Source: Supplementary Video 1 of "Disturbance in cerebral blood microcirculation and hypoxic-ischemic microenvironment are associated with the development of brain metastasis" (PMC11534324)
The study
The authors inject cancer cells into the left heart ventricle of mice and study the early steps of brain colonisation, including local blood flow, vessel factors (angiopoietin-2 and VEGF) and drugs that block them.

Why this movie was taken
It belongs to the blood-flow experiments. Female immunodeficient NSG mice carrying a cranial window received 500,000 brain-homing human JIMT-1 breast cancer cells and were imaged alive by 2-photon microscopy 1 day later, after scanning for cancer cells arrested in the vasculature. Red: tdTomato expressed by the tumour cells. Green: FITC-dextran in the blood, which marks vessels; the authors track moving red blood cells to measure flow. The orange round spots are not identified in the paper. Single panel, 100 frames; the printed clock runs from 00:00 to 00:46 m, read here as min:s (about 0.5 s per frame). Scale bar 50 µm. The file's own caption is only its name; markers and timing after injection are taken from the matching text and figure.

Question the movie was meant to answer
How does blood move in brain microvessels near tumour cells compared with other vessels in the field?

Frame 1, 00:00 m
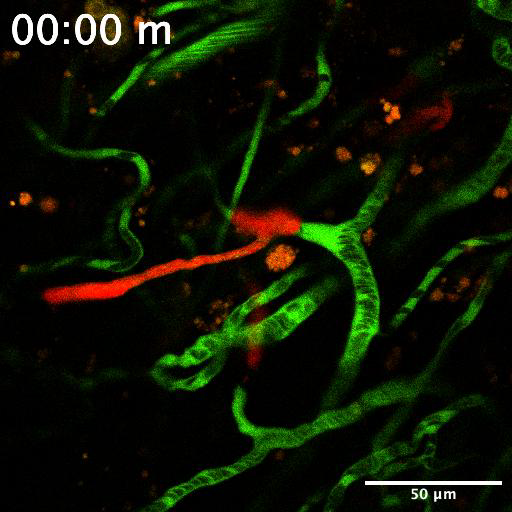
The system is a capillary bed in living mouse brain, one day after human JIMT-1 breast cancer cells entered the arterial circulation. FITC-dextran fills the plasma and red cells exclude it, so each red cell appears as a dark shadow whose movement reports flow. The thinnest lumens here are only about 3–4 µm wide, so red cells pass folded and in single file. A tumour cell is larger still and must deform to enter, so it can lodge like a plug. The movie will test whether blood still moves around such plugs.

The main tdTomato-positive cell occupies a vessel segment beside a branch point, with a thick body and an extension about 80 µm long, probably moulded by the capillary lumen. Plasma without visible red cells fills the short stub against it, as expected of a dead end. In the two adjoining arms, red cells are stacked like coins, and those in the looped capillaries are also distinct. Sharp outlines do not mean slow flow, because each scan line passes in about a millisecond. A dimmer, deeper tumour cell points toward another plasma-filled stub, and a third lies near the deep end of one open arm. A wide vessel farther away shows oblique streaks, typical of fast flow.

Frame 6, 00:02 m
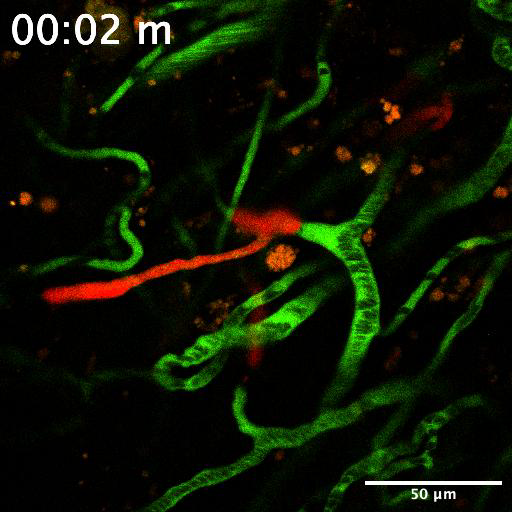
Blood is still moving through most of this bed, while the segment against the main tumour cell behaves as a dead end. Its short plasma stub stays free of visible red cells in every frame, and the tdTomato-positive cell neither shifts nor changes shape, as expected of a firmly lodged plug. In the adjoining branch, red cells remain stacked across the lumen, but each view shows a new pattern with no sign of slow creep. The visible column, nearly 30 µm long, is therefore probably replaced within each half second. Blood probably bypasses the plug through the two open arms of the junction.

The looped capillaries also show a different red-cell pattern at each time point, so they are perfused. In the tortuous capillary farther away, a dark core in the lower bend gives way to almost pure plasma within half a second. A thin, straight vessel that meets the tumour cell's other end is nearly all plasma, but one gap the length of a red cell crosses it. At this sampling rate, cells cannot be matched between frames.

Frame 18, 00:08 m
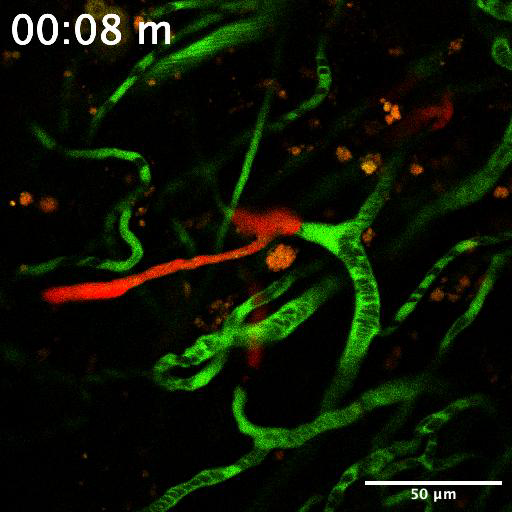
Two kinds of vessel now separate: those with through-flow, which keep receiving red cells, and blind segments, which hold only plasma. The main tumour cell stays lodged and its plasma stub admits no visible red cells over these six seconds, while red cells keep rearranging in the adjoining branch. The hooked stub near the deeper tumour cell also stays free of red cells, although its parent vessel's red-cell pattern keeps changing. Without an outlet there is little bulk flow to draw red cells in, so dextran probably fills both stubs by diffusion and slight mixing.

In the looped capillaries, clustered red cells and plasma gaps replace each other from second to second, and red cells briefly darken the tortuous capillary's lower bend, so perfusion continues close to the plug. The coin-like stacks beside the plug also fit brisk flow, because a raster scan shortens cells that move against it (PMC6610068).

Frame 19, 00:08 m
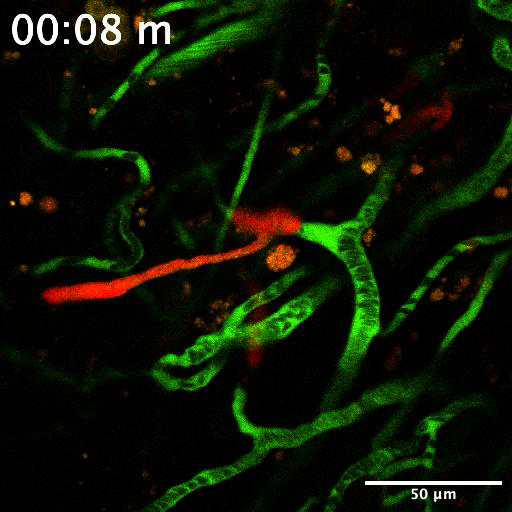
Red cells are passing through the tortuous capillary faster than its dark core first suggests. About half a second ago plasma filled its lower bend; now a dark core about 30 µm long occupies it, with a thin sleeve of plasma along each wall. The core fills the stretch that runs along the direction in which the raster advances, whereas gaps in the limb leading away from the bend are only about 5 µm long and their edges slant. A cell moving with the scan is drawn out in this way (PMC6610068), so one or a few red cells travelling at roughly 0.5 mm/s probably made the core, rather than a long train.

In the looped capillaries, red cells now occupy a limb that held mostly plasma. At the junction beside the main tumour cell, stacked red cells show in both open arms, which strengthens the idea that blood crosses the junction and bypasses the plug. The stub against the tumour cell still admits none, so occlusion here remains confined to that segment.

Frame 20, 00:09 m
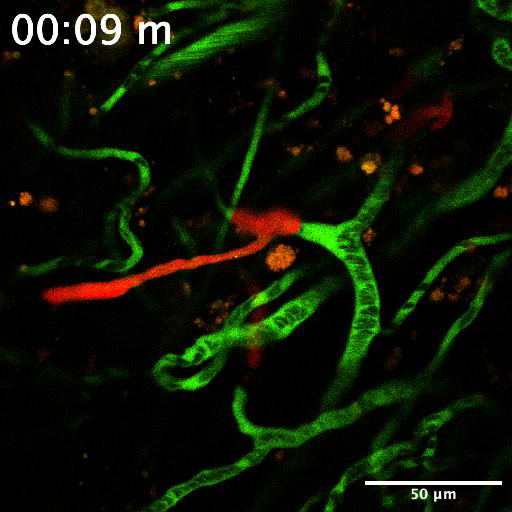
Red cells and plasma swap within half a second, as expected when each view catches different cells. The dark core in the tortuous capillary's lower bend has cleared, leaving mostly plasma. The limb above is not simply its continuation. The two limbs meet where the capillary dips out of focus and a deeper vessel joins, and red-cell shadows slant as if flow runs in opposite directions relative to that dip: either out along both limbs or in along both. The same cells therefore need not pass from one limb to the other. A capillary on the opposite side of the field that held almost pure plasma has also gained a dark core, which need not involve tumour cells.

In the looped capillaries, the return limb has swapped red cells for plasma. Red cells in the branch beside the main tumour cell have respaced but remain stacked. The plug has not moved and both blind stubs still admit no visible red cells, so brief plasma filling elsewhere differs from the persistent exclusion here.

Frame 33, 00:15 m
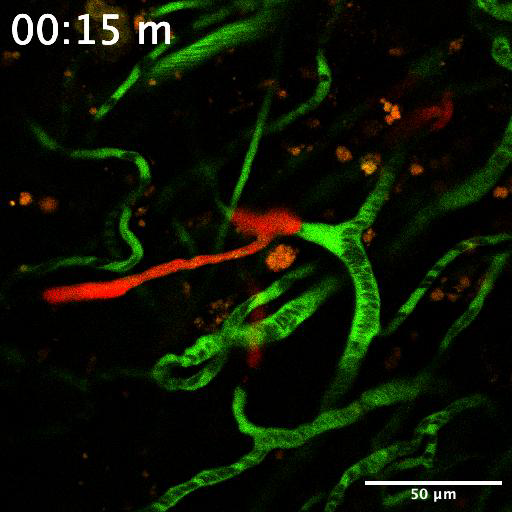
Open capillaries keep exchanging red cells and plasma around an unchanged obstruction. In the tortuous capillary, the lower bend darkens with red cells and clears to plasma three times within six seconds. The branch beside the main tumour cell looks different: its stacked red cells keep respacing, but the column never empties. Part of the reason is probably calibre, because this branch is nearly twice as wide as the tortuous capillary and can carry more red cells side by side. Diverted blood from the plugged segment might add to this, but without a recording from before arrest that is a guess.

The main tdTomato-positive cell holds its position and its stub still admits no visible red cells. The straight vessel meeting its other end carries mostly plasma, but one gap about 4 µm long, probably a red cell, crosses it roughly 20 µm from the contact. It may therefore be an open vessel passing at another depth. The hooked stub stays blind, and small tdTomato specks in the gap suggest that the deeper tumour cell occupies its continuation.

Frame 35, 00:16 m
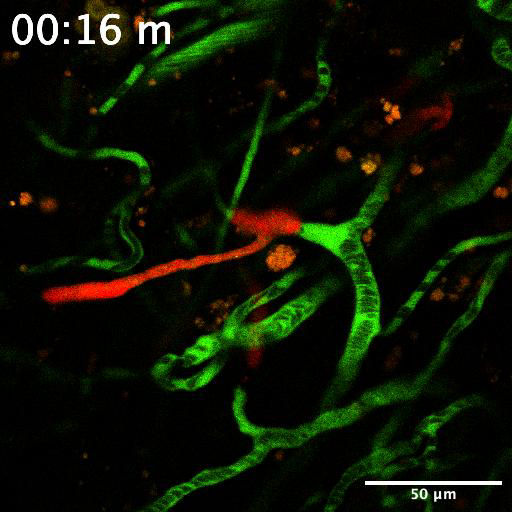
Red cells again darken the lower bend of the tortuous capillary, this time in two successive views. Mostly plasma filled the bend at the start; a dark core with thin plasma sleeves replaced it about half a second later and occupies it now. Cells moving at about the scan's own pace can cross the visible bend well within half a second, so the two views probably catch different red cells rather than one long train. The limb above stays mostly plasma, which does not show clustering because it is a separate branch. Another thin capillary far from the main tumour cell now shows short plasma plugs separated by red cells.

Beside the plug, stacked red cells respace again and a plasma gap opens partway down the branch, while the stub admits none. The hooked stub's parent vessel now appears continuous with a thin capillary. This could be a through-route, but a faint lumen continues in line on the parent's other side, so the capillary may simply cross at another depth.

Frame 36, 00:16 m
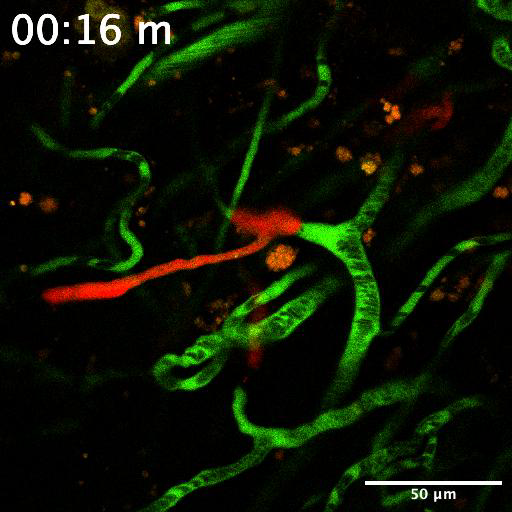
Plasma has replaced the dark core in the tortuous capillary's lower bend within about half a second, so red cells are moving through rather than lodging there. Distinct red cells now sit in the limbs on both sides, but the upper limb belongs to a separate branch, so only the other could hold the cells that left. A capillary far from the main tumour cell also carries longer plasma stretches, and the thin upper limb of the looped capillaries has swapped a red-cell core for plasma. These brief plasma phases accompany continuing flow, so plasma alone does not identify a blocked vessel.

Beside the plug, red cells have respaced across the branch, and the earlier plasma gap is less distinct, while the tumour cell and its clear stub are unchanged. The hooked stub also remains clear, although its parent vessel has a bright new plasma patch at the junction. The parent vessel's apparent link to a thin capillary has faded as red cells occupy that capillary, so the through-route remains uncertain.

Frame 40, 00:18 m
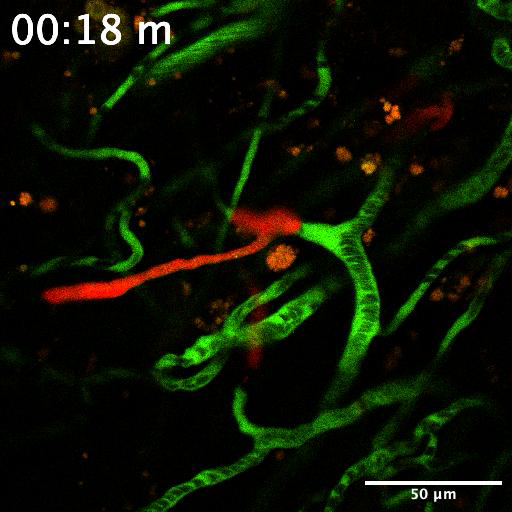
Blood keeps passing through the open capillaries without dislodging the tumour cell. A dark core fills the tortuous capillary's lower bend about half a second after the last plasma phase, is gone half a second later, and plasma then persists for the rest of the interval. Such switching is expected when each view catches only the few red cells moving with the scan. The plasma patch at the hooked stub's junction has also washed out, and red cells now darken the parent vessel up to the stub's mouth but do not enter it.

At the main tumour cell's other end, the straight vessel twice carries a gap about 5 µm long, the size of a red cell, near where the curved capillary crosses it and some 30 µm before the contact. The part touching the tumour cell stays plasma-filled. A lumen that red cells enter is a weak candidate for a dead end, and a faint continuation past the cell favours a vessel passing over or under it. On the near side, stacked red cells respace around a clear stub, consistent with blood still bypassing the plug.

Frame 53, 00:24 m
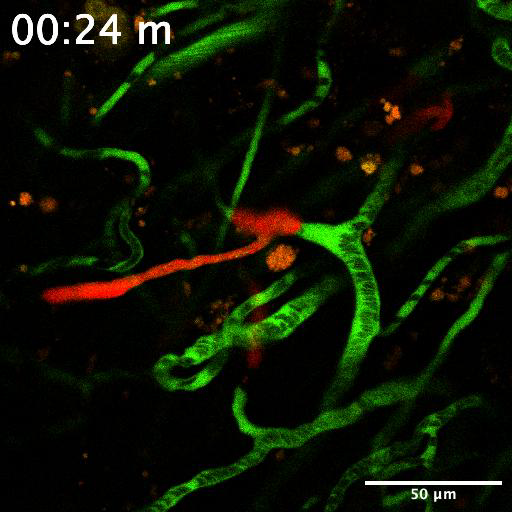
A red cell appears to reach the main tumour cell's far end early in this interval, while both blind stubs stay free of visible red cells. In the straight vessel, a gap about 4 µm long replaces plasma just before the contact in one view and is gone in the next. Plasma-filled does not therefore mean blocked there, and the vessel probably runs past the tumour cell.

In the tortuous capillary, dark cores appear in the lower bend in most views of the last three seconds, some filling only part of it, and one occupies it now. Each probably reflects one or a few red cells drawn out by the scan, so their uneven timing needs no special cause upstream.

The thin capillary near the hooked stub's parent vessel has refilled with plasma, and the apparent link has returned. Passing red cells explain its earlier fading, although the capillary could still cross at another depth. On the near side, red cells keep respacing past an unmoved plug, so tens of seconds of nearby flow have not dislodged it.

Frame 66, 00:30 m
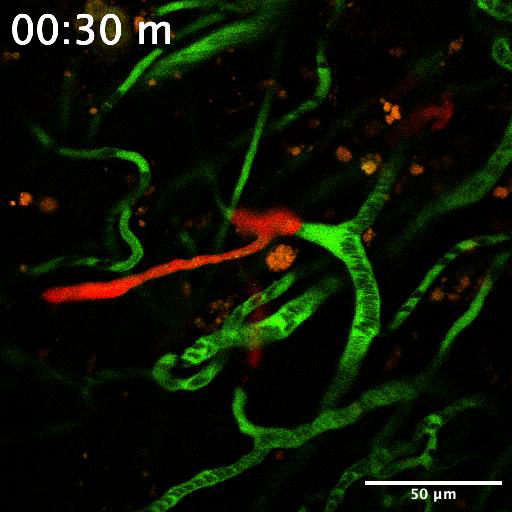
Flow around the tumour cells depends on which lumen they occupy, not simply on how close a vessel lies. The looped capillaries cross the dim, deeper tdTomato-positive strand, yet red cells and plasma gaps keep replacing each other in limbs on both sides of the crossing. The strand therefore probably passes at another depth, leaving these lumens open. The hooked stub aligned with its end still admits no visible red cells, which fits occlusion of its own segment.

At the main plug, red cells reach the stub's mouth but stay in the open arms, where stacks respace and become distinct in both. Flow probably turns the corner between those arms, leaving the plasma pocket almost unstirred. At the plug's far end, a gap about 3 µm long interrupts the straight vessel just before the contact for one view, the second such gap there, so red cells probably pass this point.

The tortuous capillary's lower bend alternates between dark cores and plasma, with plasma in the latest views.

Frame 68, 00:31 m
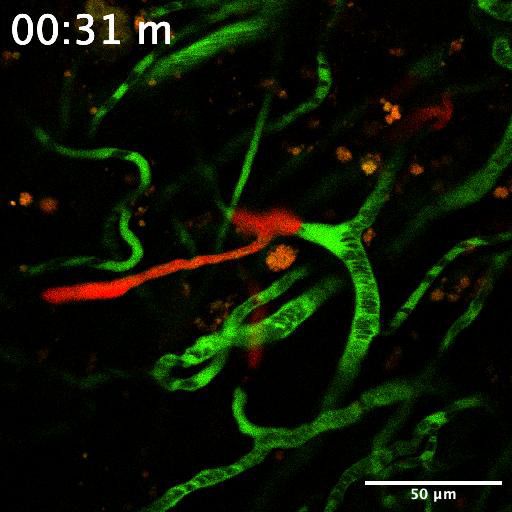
Red cells keep crossing the open capillaries, while the plugged segment takes no part. In the tortuous capillary's lower bend, plasma, a dark core with plasma sleeves and plasma again appear in three successive views. One or a few fast red cells drawn out by the scan would look the same as a train. Thin capillaries elsewhere change in their own ways: one beyond the open branch darkens along its length, while others gain short red-cell breaks. Mismatches of this kind are expected when unrelated cells are sampled every half second, so they do not show blood being shifted from one vessel to another.

In the looped capillaries, clustered red cells replace a large plasma gap beside the deeper tumour strand, so that lumen is still perfused. At the main junction, red cells bunch across the stub's mouth and stack down one arm, while those in the other arm become less distinct. None enters the stub, so flow probably still turns the corner past it. The main tumour cell is unmoved, and plasma is continuous along the vessel touching its far end.

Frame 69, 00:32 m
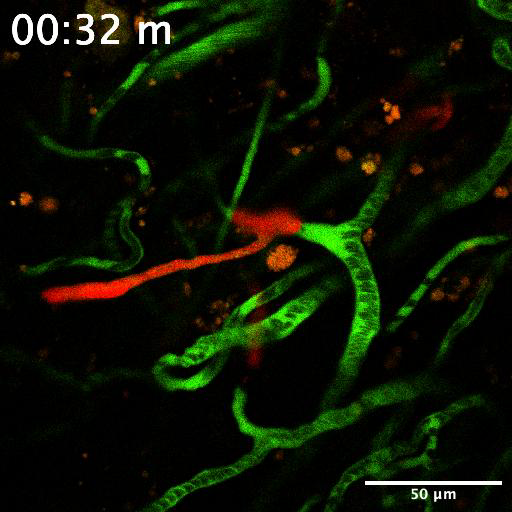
A new set of red cells fills the view within about half a second. The tortuous capillary's lower bend again holds a dark core with thin plasma sleeves, and red cells also shorten the plasma in the limb above. The two limbs meet at the out-of-focus dip, where a deeper vessel joins, and carry flow in opposite directions relative to it, so these are different red cells rather than one long train. Meanwhile, a thin capillary beyond the main tumour cell has lost its red-cell breaks and holds continuous plasma. Single-file traffic leaves such gaps by chance, so this need not reflect any exchange between vessels.

In the looped capillaries, plasma refills the return limb and a sharp plasma plug sits in the limb beside the deeper strand, so perfusion continues. At the main junction, red cells stack more distinctly from the stub's mouth down the wide branch. None enters the stub, and the tumour cell is unmoved.

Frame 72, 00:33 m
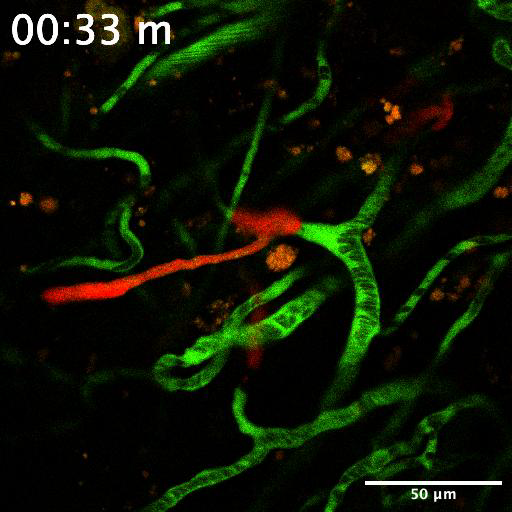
Red-cell traffic keeps reshuffling across the open capillaries, while the main tumour cell still blocks its segment. The dark core in the tortuous capillary mostly clears within about half a second, and by the end a partial core with plasma sleeves has returned to the lower bend. The limb above loses its red cells and now holds nearly continuous plasma, as it can do independently because it is a separate branch.

In the looped capillaries, red cells replace plasma in the return limb, while plasma plugs appear in the thin upper limb and near the loop's turn. This exchange beside the deeper strand again shows a perfused lumen.

At the main junction, red cells respace at the stub's mouth without entering. At the tumour cell's far end, a faint dark break now appears in the straight vessel, about 15 µm before the contact. It is much weaker than the earlier gaps, but if it is a red cell it adds to the case for a vessel passing over or under the plug.

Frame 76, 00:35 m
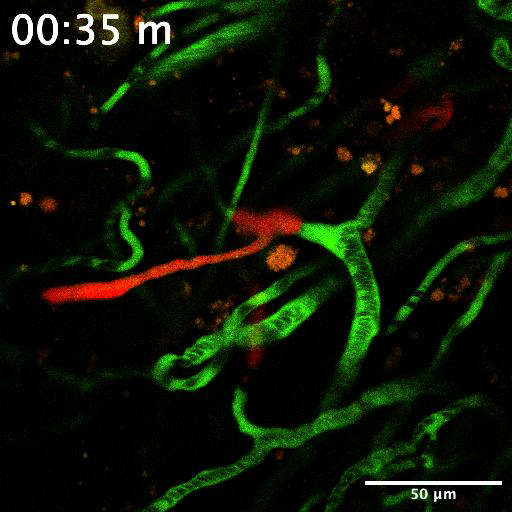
Red cells keep occupying the tortuous capillary: the dark core with plasma sleeves fills its lower bend in three successive views, then plasma replaces it within about half a second. Other dark spells have lasted as long or longer, so this is not a slowdown. Cells moving at about the scan's pace would cross the bend between views, so the three views probably show different red cells. Its dark phase varies in length as chance arrival alone would produce.

At the main tumour cell's far end, another gap about 5 µm long, the size of a red cell, crosses the upper part of the straight vessel some 30 µm before the contact, and plasma is continuous again by the end. Sparse red cells therefore still travel in this vessel, which continues to favour an open lumen running past the plug.

On the near side, red cells appear in both open arms and stack more finely in the wide branch, but none enters the stub. In the looped capillaries, coin-like stacks form near the turn, so that lumen remains perfused.

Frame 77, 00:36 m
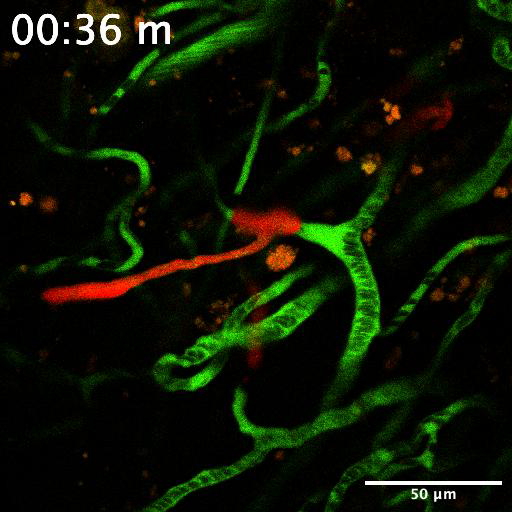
A red cell reaches the main tumour cell's far end again. In the straight vessel, a dark gap about 7 µm long, roughly one red cell, replaces plasma just before the contact, while the dim vessel converging at that point keeps its plasma. This is the third gap to appear at the contact, so the straight vessel probably drains or feeds beyond it, or merely crosses the tumour cell.

On the near side the stub still excludes red cells, and regular stacks now run from its mouth down much of the wide branch, so open lumen begins right beside the plug. A thin capillary carrying several red cells appears to join this branch partway down. The slant of its red-cell shadows suggests brisk flow away from the branch, if the raster advances in its usual order, so it is probably an outlet. A neighbouring capillary swaps plasma for a dark core with plasma sleeves, while the tortuous capillary's lower bend keeps its plasma.

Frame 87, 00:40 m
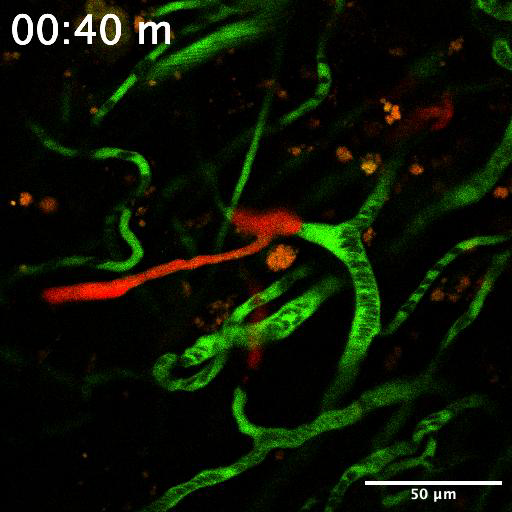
The plugged segment and the open bed keep behaving differently, and the tumour cell's far end now looks more like a crossing vessel than a dead end. The dark gap in the straight vessel closes within about half a second and plasma then reaches the contact, as if a single red cell had passed. A faint vessel continues in line beyond the tumour cell's edge, so blood probably runs past this end, although the connection is too dim to confirm.

Red cells are sparser in the tortuous capillary's lower bend: plasma fills it in most views, but partial dark cores appear about midway through the interval, so flow has not stopped. Such a spell is expected when cells arrive by chance and needs no change in supply. In the looped capillaries, a plasma plug forms and disperses among clustered red cells, and the return limb swaps plasma for a dark core. At the main junction, stacks respace along the wide branch, but none enters the stub, and the tumour cell remains lodged.

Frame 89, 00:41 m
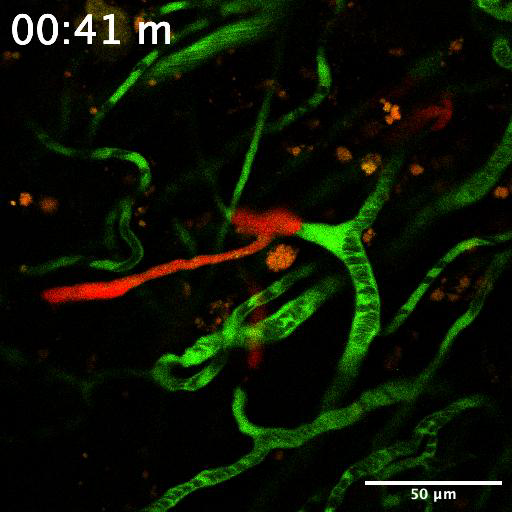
Red cells return to the tortuous capillary's lower bend, so the sparse spell was not a new blockage. A dark core with plasma sleeves replaces plasma within about half a second and is there in the next view too, probably made by different cells. Meanwhile, the thin capillary that appears to leave the wide branch shows fewer red cells and longer plasma stretches, as chance spacing can produce.

In the looped capillaries, the thin upper limb gains a red-cell core and then regains plasma plugs, so flow continues past the deeper tumour strand. The thin capillary beside the hooked stub's parent vessel looks continuous with it again in the last view. A faint lumen continues on the parent's other side, so overlap at different depths remains as likely as a junction. The hooked stub still admits no red cells.

At the main junction, red cells line both open arms but leave the stub clear. The tumour cell stays lodged. In the straight vessel, a red-cell-sized gap crosses the part farthest from the tumour cell, while plasma is continuous up to the contact.

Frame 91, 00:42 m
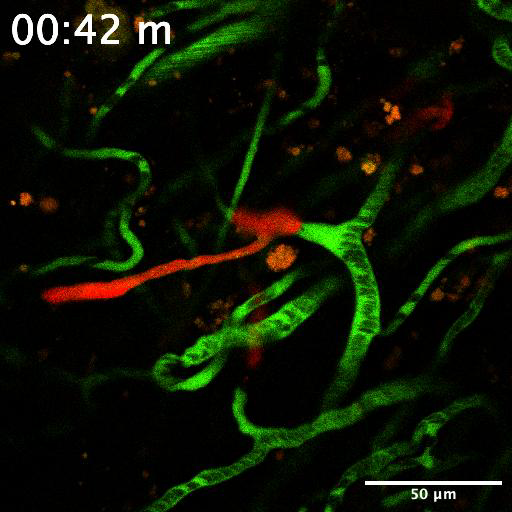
Red cells now appear on the other side of the main tumour cell's far contact, while the plugged segment stays out of the traffic. In one view, a gap about 6 µm long, the length of a red cell, interrupts the faint lumen that continues the straight vessel beyond the tumour cell's edge. Together with earlier gaps before the contact, this supports a vessel that passes the plug rather than ends against it.

In the tortuous capillary, the dark core persists through one more view, then plasma replaces it in the lower bend. The thin capillary near the hooked stub's parent vessel fills with a red-cell core and the apparent link fades. Passing red cells can hide it, but this does not tell a junction from overlap.

In the looped capillaries, plasma refills the return limb, a longer red-cell core forms in the thin upper limb, and red cells stack more distinctly beside the deeper tumour strand, so that lumen remains perfused. At the main junction, red cells respace past the stub's mouth without entering. The hooked stub also stays clear, and the main tumour cell has not moved.

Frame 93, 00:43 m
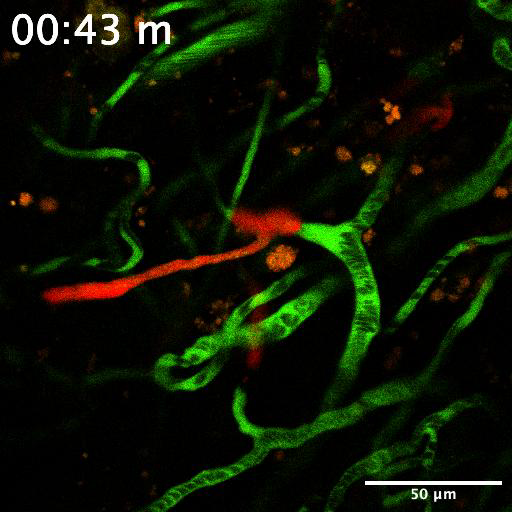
Red cells and plasma swap again within about a second, and the main tumour cell's far end gives further evidence of through-flow. In the straight vessel, a short dark gap opens just before the contact, then plasma fills it about half a second later. This is the fourth gap seen at the contact, and one was seen beyond it a second earlier, so sparse red cells probably pass this end and a complete dead end is unlikely.

In the capillary near the hooked stub's parent vessel, plasma returns and restores the apparent link. Cells could cross this stretch within one half-second step, so the order of refilling does not show direction. Meanwhile, the capillary that appears to leave the wide branch gains closely spaced red cells, and partial dark cores occupy the tortuous capillary's bend.

In the looped capillaries, a red-cell core replaces plasma in the return limb. Beside the plug, red cells respace along both open arms, but neither blind stub admits any.

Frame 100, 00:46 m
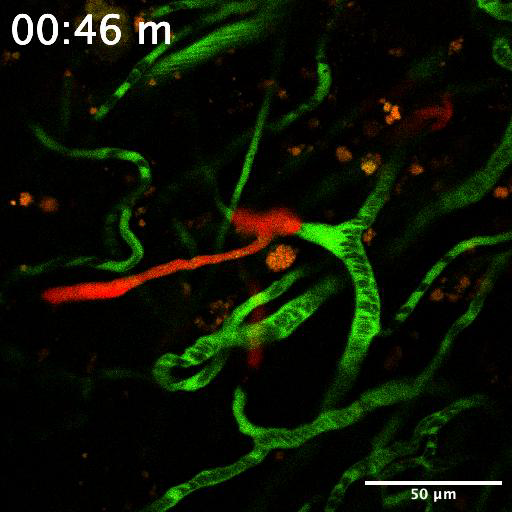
The recording ends with the same division it began with: red cells keep passing through the open capillaries, while both blind stubs stay free of them. In the tortuous capillary's lower bend, partial dark cores hold for about 1.5 s, plasma replaces them, and another core fills the bend for a single view before plasma returns. The capillary that appears to leave the wide branch keeps trading red cells and plasma, as do the looped capillaries crossing the deeper tumour strand.

At the main junction, fine red-cell stacks line both open arms right up to the stub's mouth. The tumour cell has not moved in 46 s, so it is firmly lodged, and blood probably bypasses it there. At its far end plasma reaches the contact, but the red-cell-sized gaps seen before and beyond it favour an open vessel running past.

Obstruction therefore looks local to the occupied segments. The slant of red-cell shadows suggests at least about 0.3–0.7 mm/s in the open lumens where it can be read, including a looped limb crossing the tumour strand, but nothing here shows whether they were faster before arrest.

